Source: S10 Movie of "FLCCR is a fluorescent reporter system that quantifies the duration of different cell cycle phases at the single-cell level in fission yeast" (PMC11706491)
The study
The authors put four fluorescent markers into Schizosaccharomyces pombe to follow cell cycle phases in single, unsynchronised cells, and use them in several mutants, including cells in which the MAP kinase Sty1 is deleted or inhibited.

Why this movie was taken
It is the inhibitor-treated sty1-as sample; companion movies show sty1-as with DMSO and wild type with DMSO or drug. The sty1-as allele can be blocked by the ATP analog 3-MB-PP1 (10 µm as written), added just before imaging without pretreatment. Cells grow in minimal medium (EMM) at 30°C. Magenta: mCherry-Pcn1 (nuclear, punctate in S phase) and mCherry-RitC (cell membrane). Cyan: Sid2-GFP (spindle pole body and division site). Green: SynCut3-mTagBFP2 (nuclear in mitosis, cytoplasmic in S-G2). Single panel; Airyscan confocal, maximum projection of 3 µm (0.75 µm steps), one frame every 3 min. The caption says 10 h; the printed clock, apparently h:min, runs 00:00 to 06:27. Scale bar 10 µm.

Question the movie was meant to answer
Does inhibiting Sty1 affect cell cycle length, the duration of its phases, cell size or growth rate in unstressed cells?

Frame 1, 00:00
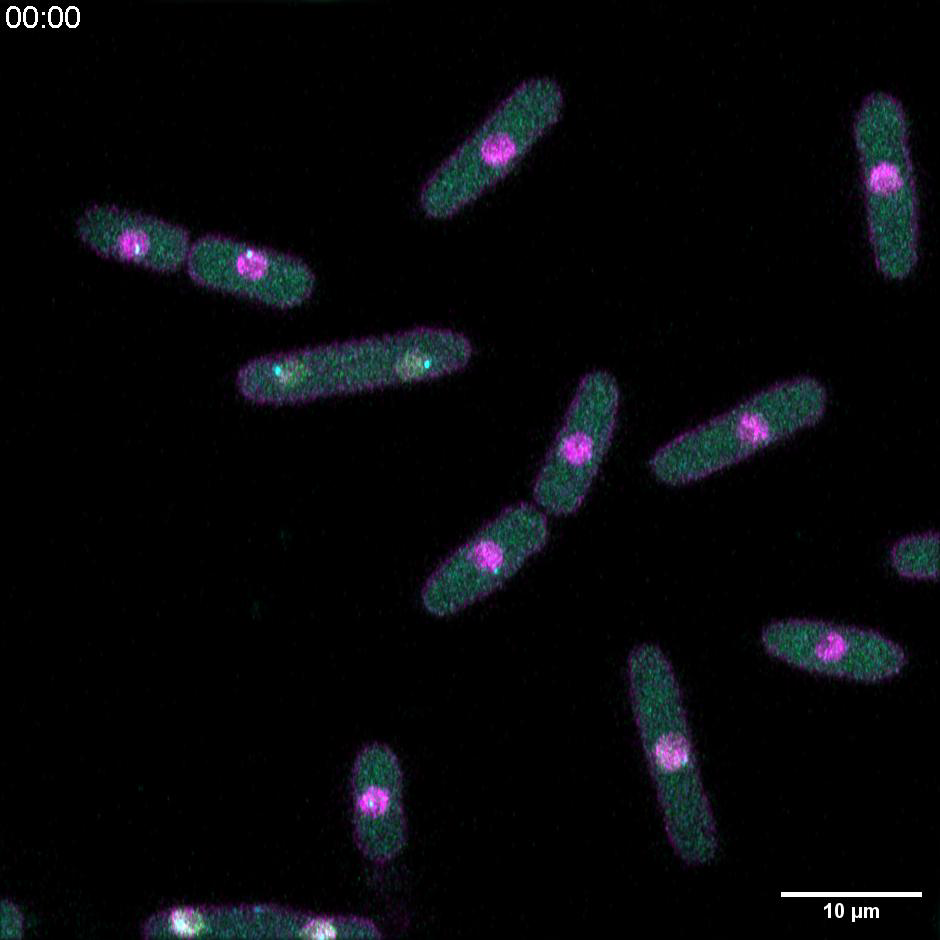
Fission yeast cells are rods that grow at their tips and divide in the middle, coupling size to division mainly by delaying mitosis in a long G2 until Cdk1 is activated. Other work shows that the stress MAP kinase Sty1 can promote mitotic entry, partly through Polo kinase, and that cells lacking it divide long (PMC6946801). Here 3-MB-PP1 should block Sty1-as without applied stress, testing whether basal Sty1 activity sets cycle timing, size or growth.

The population is unsynchronised, and because the drug has only just been added, these states were largely set beforehand. Most cells are in interphase, with one Pcn1-filled nucleus and cytoplasmic SynCut3. Some nuclei look mottled, possibly replicating, but one frame cannot establish S phase. Two end-to-end pairs are probably recently separated sisters; several of these cells still carry Sid2 at a spindle pole body. One cell about 16–17 µm long is in late mitosis: its two nuclei retain SynCut3, and Sid2 marks the poles facing the tips, as expected after anaphase spindle elongation. A second binucleate cell, cut by the field edge and of similar length, is slightly ahead: its nuclei also hold SynCut3, but Sid2 already marks mid-cell. A similarly long cell with a single paler nucleus may be importing SynCut3 as it enters mitosis. These lengths, against about 8–9 µm for the shortest cell, cannot yet be attributed to the inhibitor.

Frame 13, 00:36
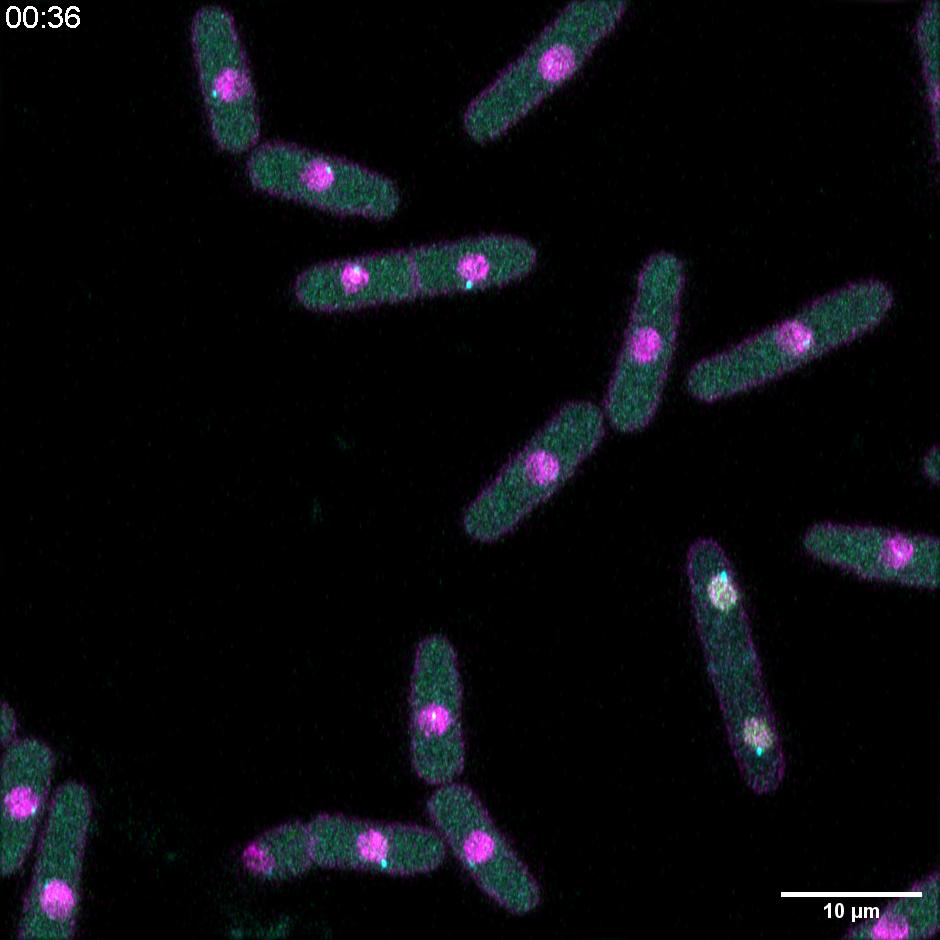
Mitosis, septation and tip growth all continue in the inhibitor, so within the first half hour basal Sty1 activity is not strictly required for them. The long cell suspected of entering mitosis did so: SynCut3 emptied from its cytoplasm into the nucleus, most strongly by 00:24, as expected when Cdk1 drives it inward. The nucleus stretched by 00:30, and the two products, each with Sid2 at its outer pole, now lie about 10 µm apart.

The earlier late-mitotic cell lost nuclear SynCut3 as Cdk1 activity presumably fell. Sid2 reached its division site by 00:06, spanned the middle by 00:12–00:18, then left, leaving RitC-marked membrane between unseparated daughters. Their nuclei filled with bright Pcn1, consistent with S phase, which overlaps septation in this yeast. The binucleate cell at the field edge stayed just ahead: Sid2 spanned it by 00:06 and was gone by about 00:21, and its daughters hinged apart at 00:33–00:36, so the whole septation-to-separation sequence has now run once in the drug.

Several interphase cells lengthened by roughly 2 µm, while the septating cell barely grew. The newly mitotic cell reached about 18 µm, but much of that growth preceded the drug.

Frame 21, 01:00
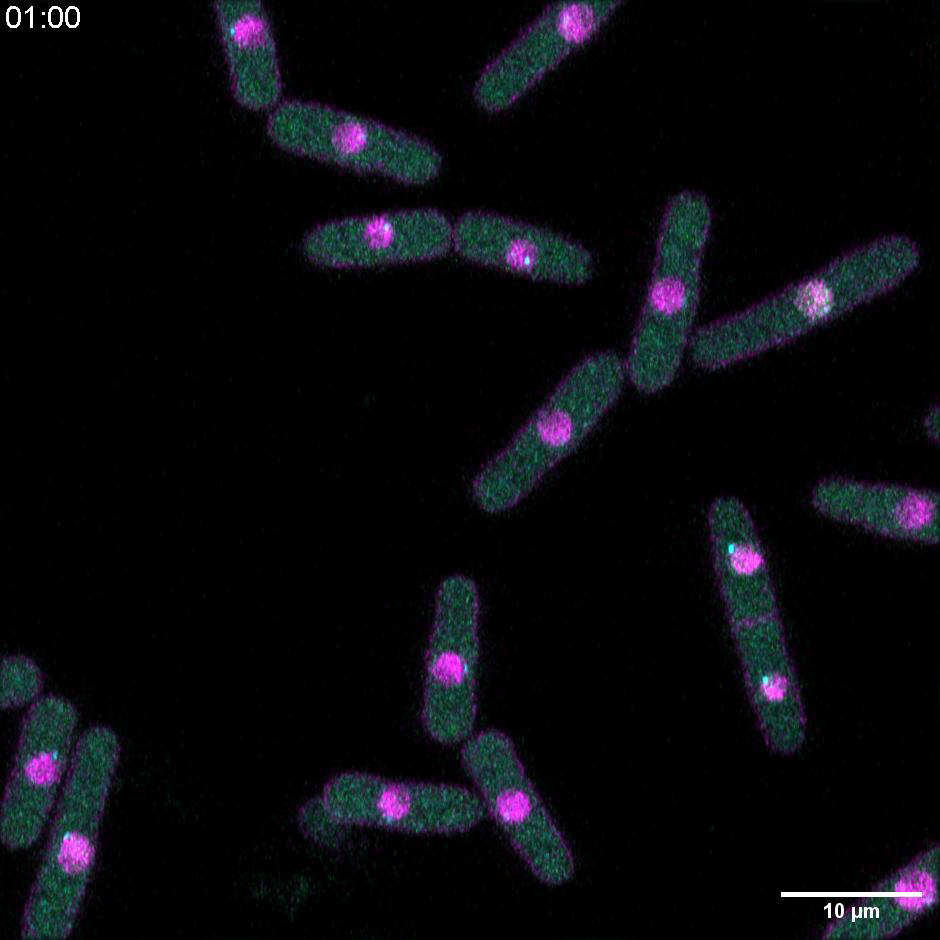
The second mitotic cell now completes mitotic exit in the inhibitor. Its nuclei drew slightly closer and the Sid2-bearing poles lost their fixed tipward orientation between 00:39 and 00:45, consistent with the spindle having disassembled. SynCut3 drained from both nuclei, probably as Cdk1 activity collapsed. Sid2 reached the division site by 00:39, spanned it through 00:51 and was gone by 00:57, leaving a RitC-marked partition. Bright, uneven Pcn1 in the daughter nuclei again suggests S phase before separation. This cell barely lengthened, remaining near 19 µm.

The pair whose septum formed by 00:18 separated around 00:39–00:42, following the field-edge pair, hinging apart and gaining rounded new ends. Another long interphase cell grew to about 18 µm while SynCut3 accumulated in its still-single nucleus, most clearly by 01:00, indicating mitotic entry. Long size at entry fits reduced Sty1 input to the G2/M switch, but without the DMSO and wild-type comparisons it cannot establish a drug effect, especially so soon after addition.

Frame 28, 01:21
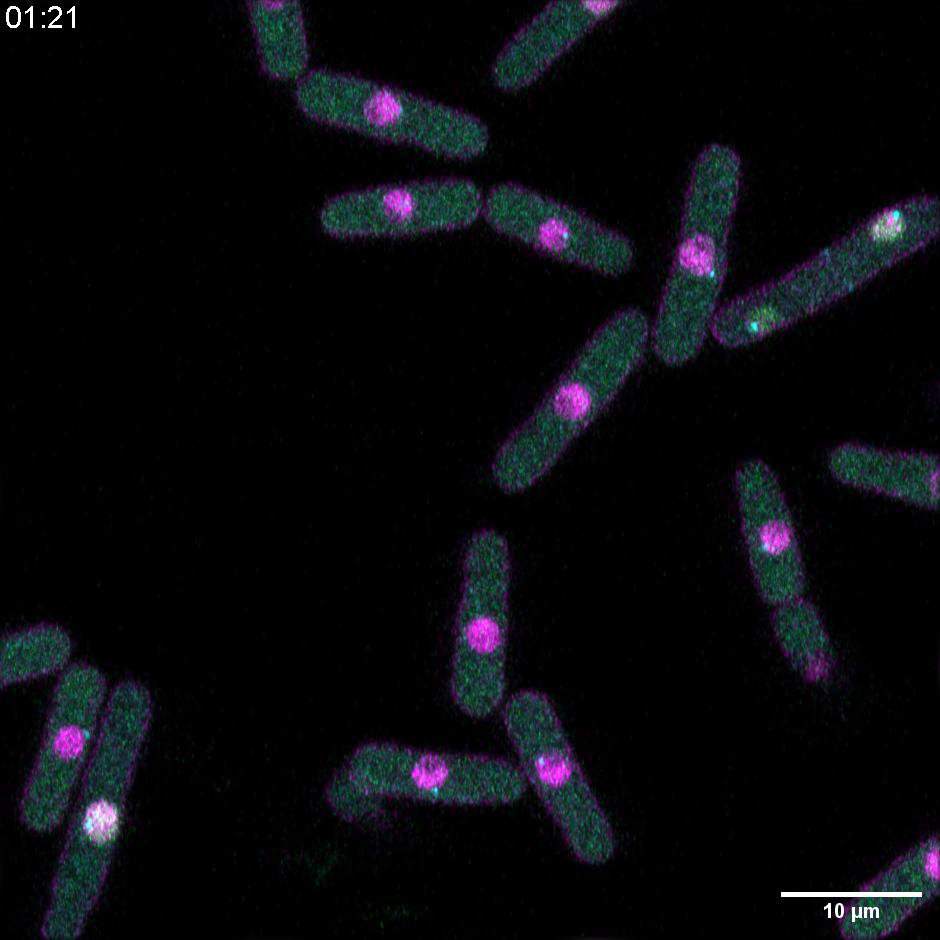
The third mitosis runs to late anaphase, so chromosome segregation stays fast once Cdk1 has been switched on in the inhibitor. SynCut3 filled this nucleus as the cytoplasm emptied through 01:06. The nucleus was elongated by 01:12 and divided by 01:15, and the spindle presumably then drove the products about 11 µm apart by 01:21, with Sid2 at both outer poles. Faint Sid2 specks near mid-cell may mark its arrival at the division site.

The second septated pair split by 01:12, roughly 15 minutes after Sid2 left the septum, probably through septum digestion and turgor. One daughter then tilted out of the imaged depth, so its apparent shortening is not real.

Another cell, at least 19 µm long, accumulates nuclear SynCut3 from about 01:12, indicating mitotic entry. Several mid-length interphase cells gained about 1–1.5 µm, while a short sister gained roughly half that. Long entry size with continued growth fits a later G2/M trigger, but still needs the controls.

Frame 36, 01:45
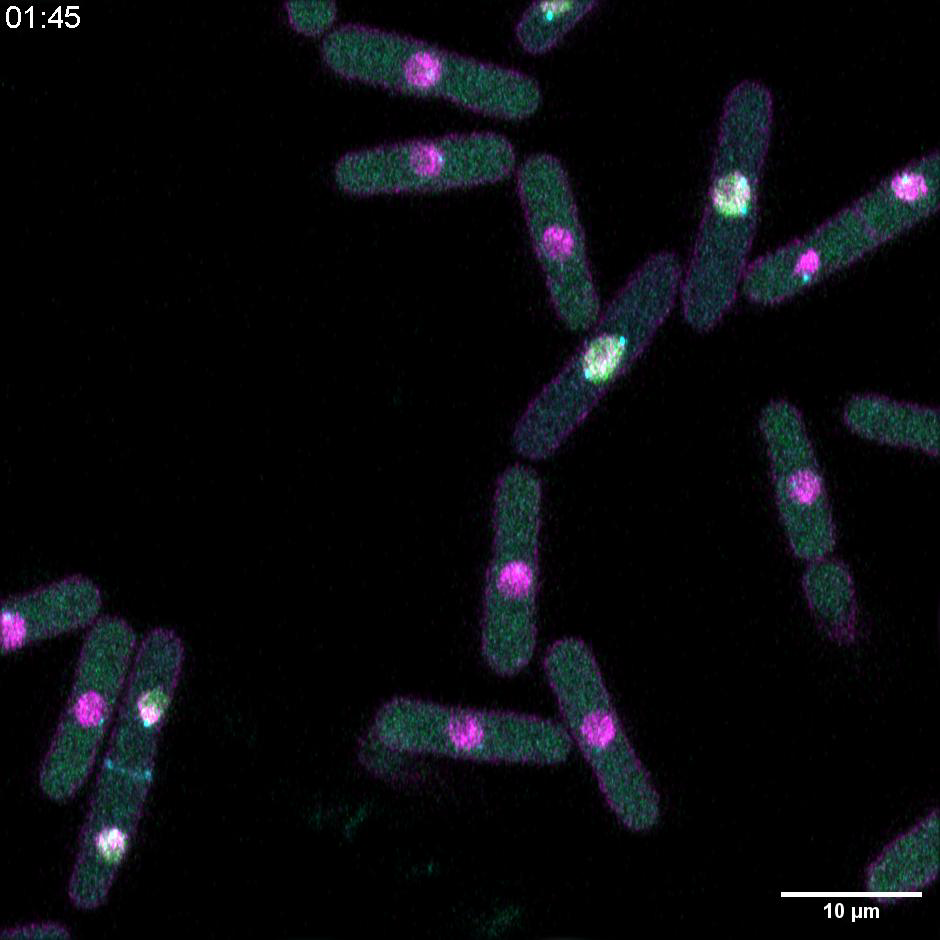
With the inhibitor now present for well over an hour, two more cells switch on Cdk1, again at about 18 µm. In the central cell, SynCut3 entered the nucleus from about 01:33 and its cytoplasm emptied by 01:42. Sid2 now marks opposite sides of that nucleus, so the spindle poles have separated. The upright cell beside it entered mitosis a few minutes later, having lengthened roughly 2 µm since 01:21, so tip growth continues until entry.

The previously entering cell, now about 20 µm long, elongated its nucleus by 01:33, divided it by 01:36 and recruited Sid2 across mid-cell by 01:42. SynCut3 is returning to its cytoplasm but lingers in both nuclei. In the third mitotic cell, Sid2 spanned the division site by 01:24–01:33 and left by 01:42, as Pcn1 brightened in the nuclei.

Entry to septal Sid2 took roughly 25–30 minutes in both cells. Long entry size therefore comes without obviously prolonged mitosis, placing any Sty1 effect more plausibly in G2, pending controls.

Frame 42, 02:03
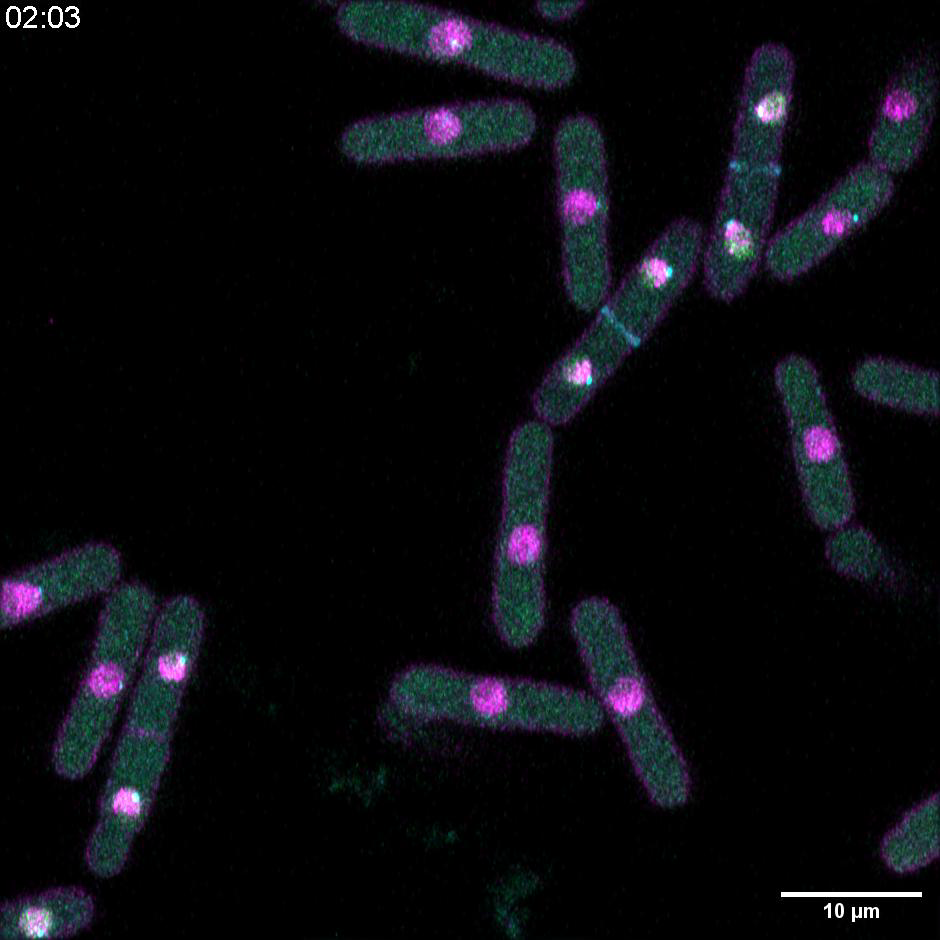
The two neighbouring mitotic cells pass through anaphase and start cytokinesis about 3–6 minutes apart, so chromosome segregation and the Sid2 septation signal stay coupled in the inhibitor. The central cell's nucleus elongated by 01:48 and divided by 01:51. Sid2 reached its division site by 01:54 and still spans it. SynCut3 is now draining from its nuclei, and its poles have lost their tipward orientation, suggesting spindle disassembly. The upright cell divided its nucleus by 01:54 and recruited Sid2 by 02:00, strongest at the cell edges as expected for a ring.

In the cell that entered at about 20 µm, Sid2 left after roughly 12–15 minutes, leaving a RitC partition and Pcn1-rich daughter nuclei. The third mitotic pair hinged apart around 01:54–01:57, again some 12–15 minutes after Sid2 left.

Mitotic cells barely lengthened, whereas several long interphase cells gained about 1 µm. Delayed G2 exit with sustained growth remains plausible; this steady late-cycle timing offers no sign of a slower mitosis.

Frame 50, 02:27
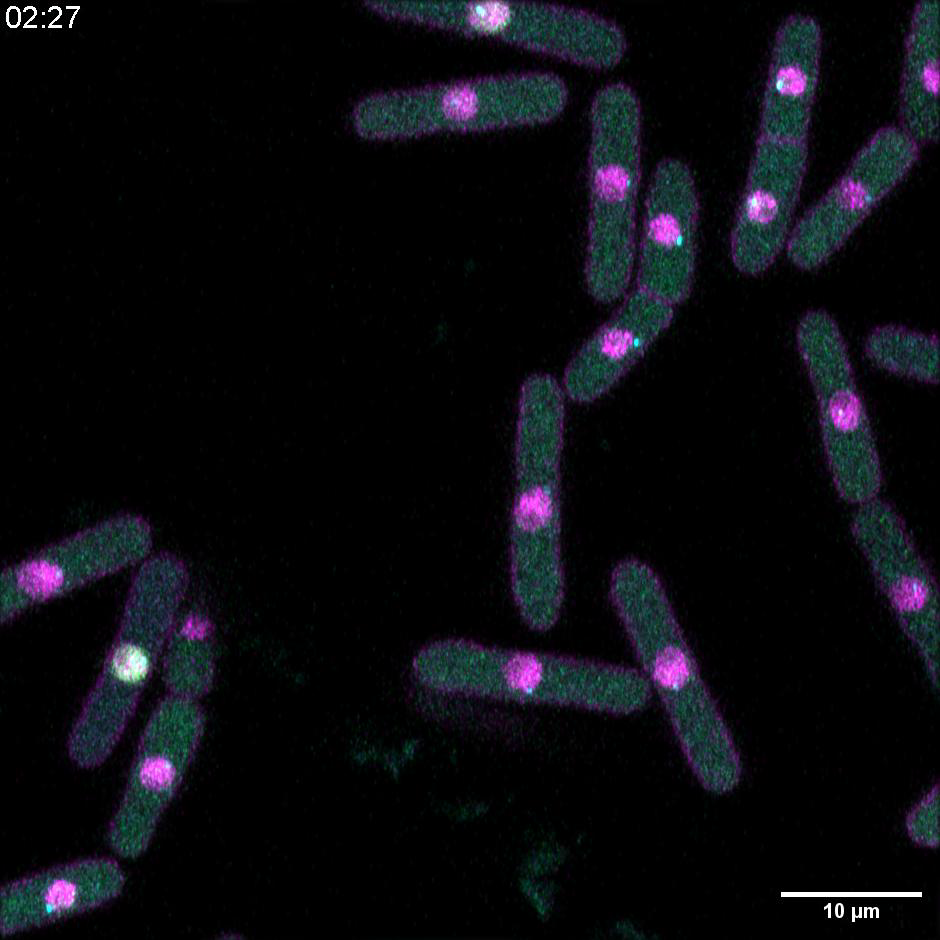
Two more G2 cells switch on Cdk1 while the previous divisions finish, but at clearly different sizes, so a single long entry length does not describe this population. The cell beside the left septated pair had moved SynCut3 into its nucleus by 02:24 and emptied its cytoplasm at only about 16 µm. The top cell, at least 18 µm long, shows strong nuclear SynCut3 by 02:27. Two other cells near 18 µm remain in interphase, with SynCut3 still cytoplasmic and Pcn1 filling single nuclei, probably in G2. Entry at about 16 µm after more than two hours of inhibitor weakens any reading of size from individual cells.

Sid2 left the central division site around 02:15 and the upright one by 02:18. The central daughters hinged apart by 02:27, some 12 minutes later; the upright pair is still joined by its RitC partition. The left pair also separated. Long interphase cells gained about 1.5–2 µm, so basal Sty1 activity is not strictly required for tip growth.

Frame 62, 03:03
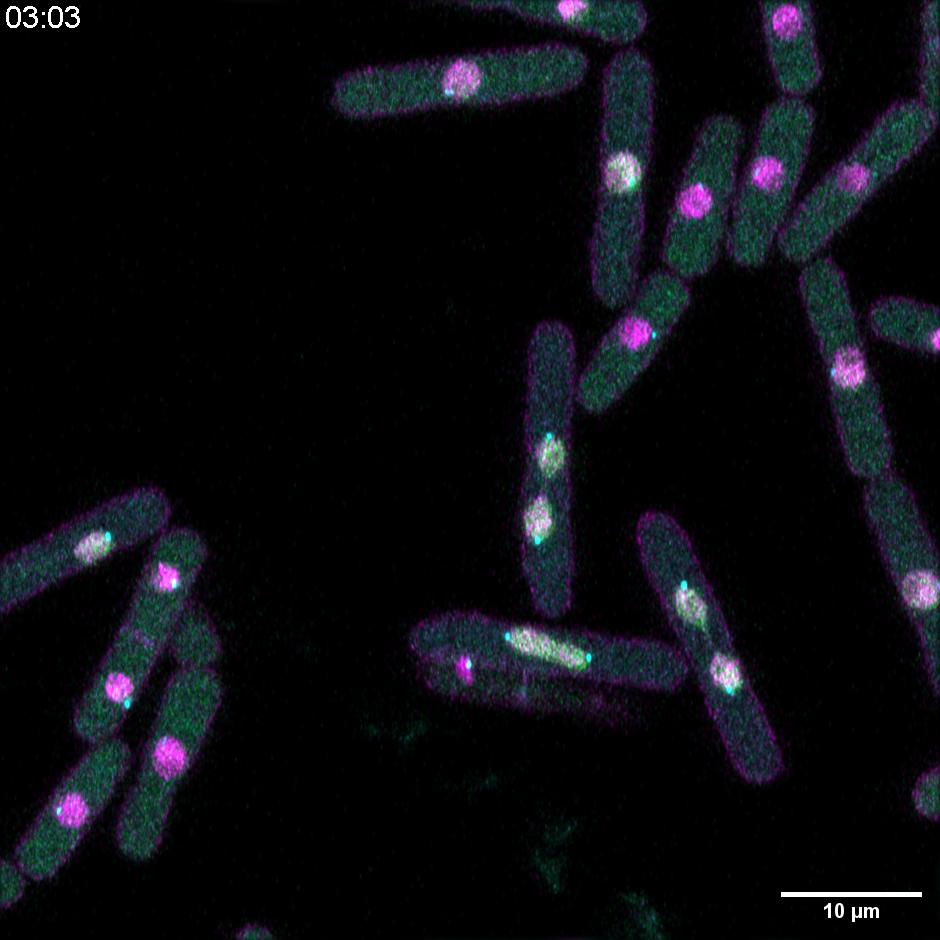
Several G2 cells that kept growing in the inhibitor now switch on Cdk1, most of them at greater lengths than before. The two cells near 18 µm that were still in interphase at 02:27 lengthened to about 20–21 µm, confirming that they were in G2. They imported SynCut3 by 02:51, had separated Sid2 poles by 02:57 and divided their nuclei by 03:03, a thin strand still joining the products in the tilted one. The horizontal neighbour, at about 20 µm, elongates its nucleus, and the left cell reaches anaphase slightly earlier. This near-synchrony probably reflects similar starting sizes rather than signalling.

The upper upright cell enters mitosis at about 18 µm, having gained roughly 3 µm in 36 minutes. The roughly 16 µm cell divided its nucleus by 02:36, held Sid2 mid-cell from 02:42 to about 02:54 and became two Pcn1-rich daughters behind a RitC partition. Beneath the horizontal cell, another cell mostly below the imaged depth shows a Pcn1-filled nucleus with a Sid2 pole and a faint partition at 03:03, so it too has septated.

Long G2 growth followed by rapid mitosis strengthens the case for delayed G2/M, but the 16–21 µm spread still demands population comparison with controls.

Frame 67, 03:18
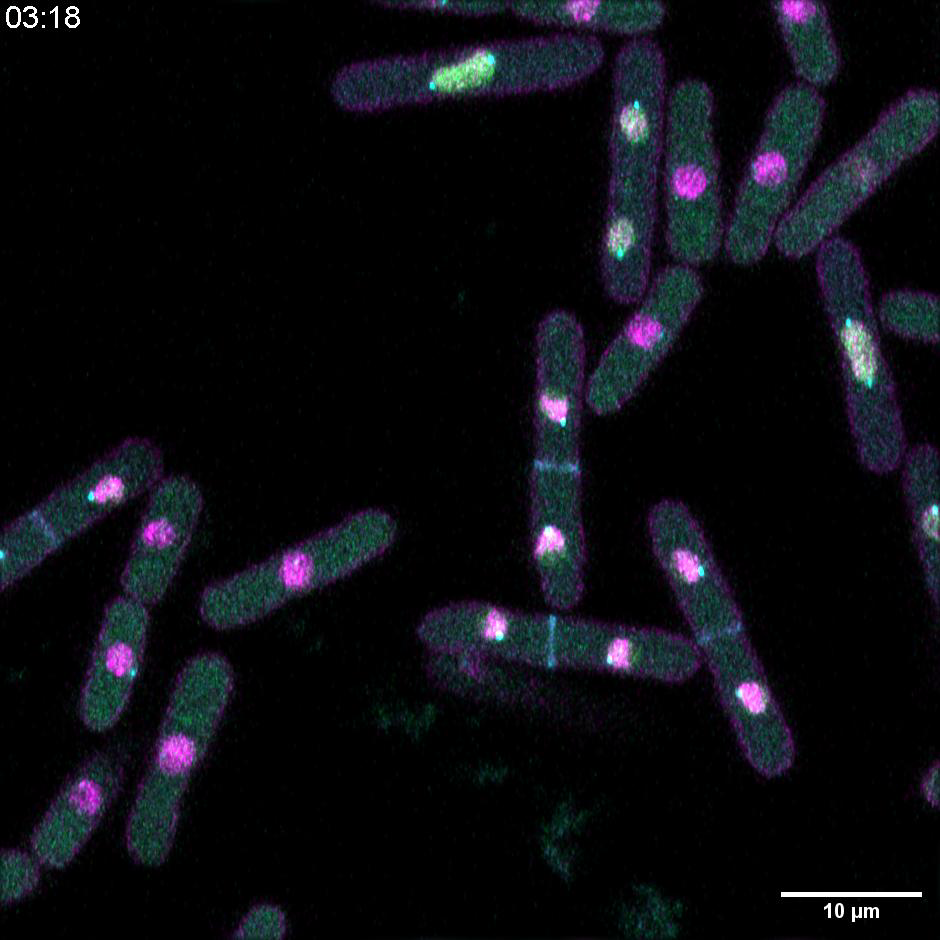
Four mitotic cells move from anaphase into mitotic exit and cytokinesis, and none grows appreciably while doing so. In the central, horizontal and tilted cells, about 20–21 µm long, the nuclei moved far apart by 03:09. SynCut3 then drained out and the poles swung inward, consistent with falling Cdk1 activity and spindle disassembly. Sid2 reached the left cell's division site by 03:09, the central cell's edges and the horizontal cell's middle by 03:12, and the tilted cell's by 03:18. The tilted cell divided its nucleus before the horizontal one, so anaphase-to-septation timing varies by several minutes.

Upstream, the upper upright cell segregated its chromosomes by 03:15. The top cell, about 19 µm, and the right-hand cell, only about 16–17 µm, filled their nuclei with SynCut3 by 03:12 and now elongate them. Entry size thus remains broad.

The left Pcn1-rich pair hinged apart around 03:12, and a previously upended interphase cell fell flat, revealing its length of about 15 µm.

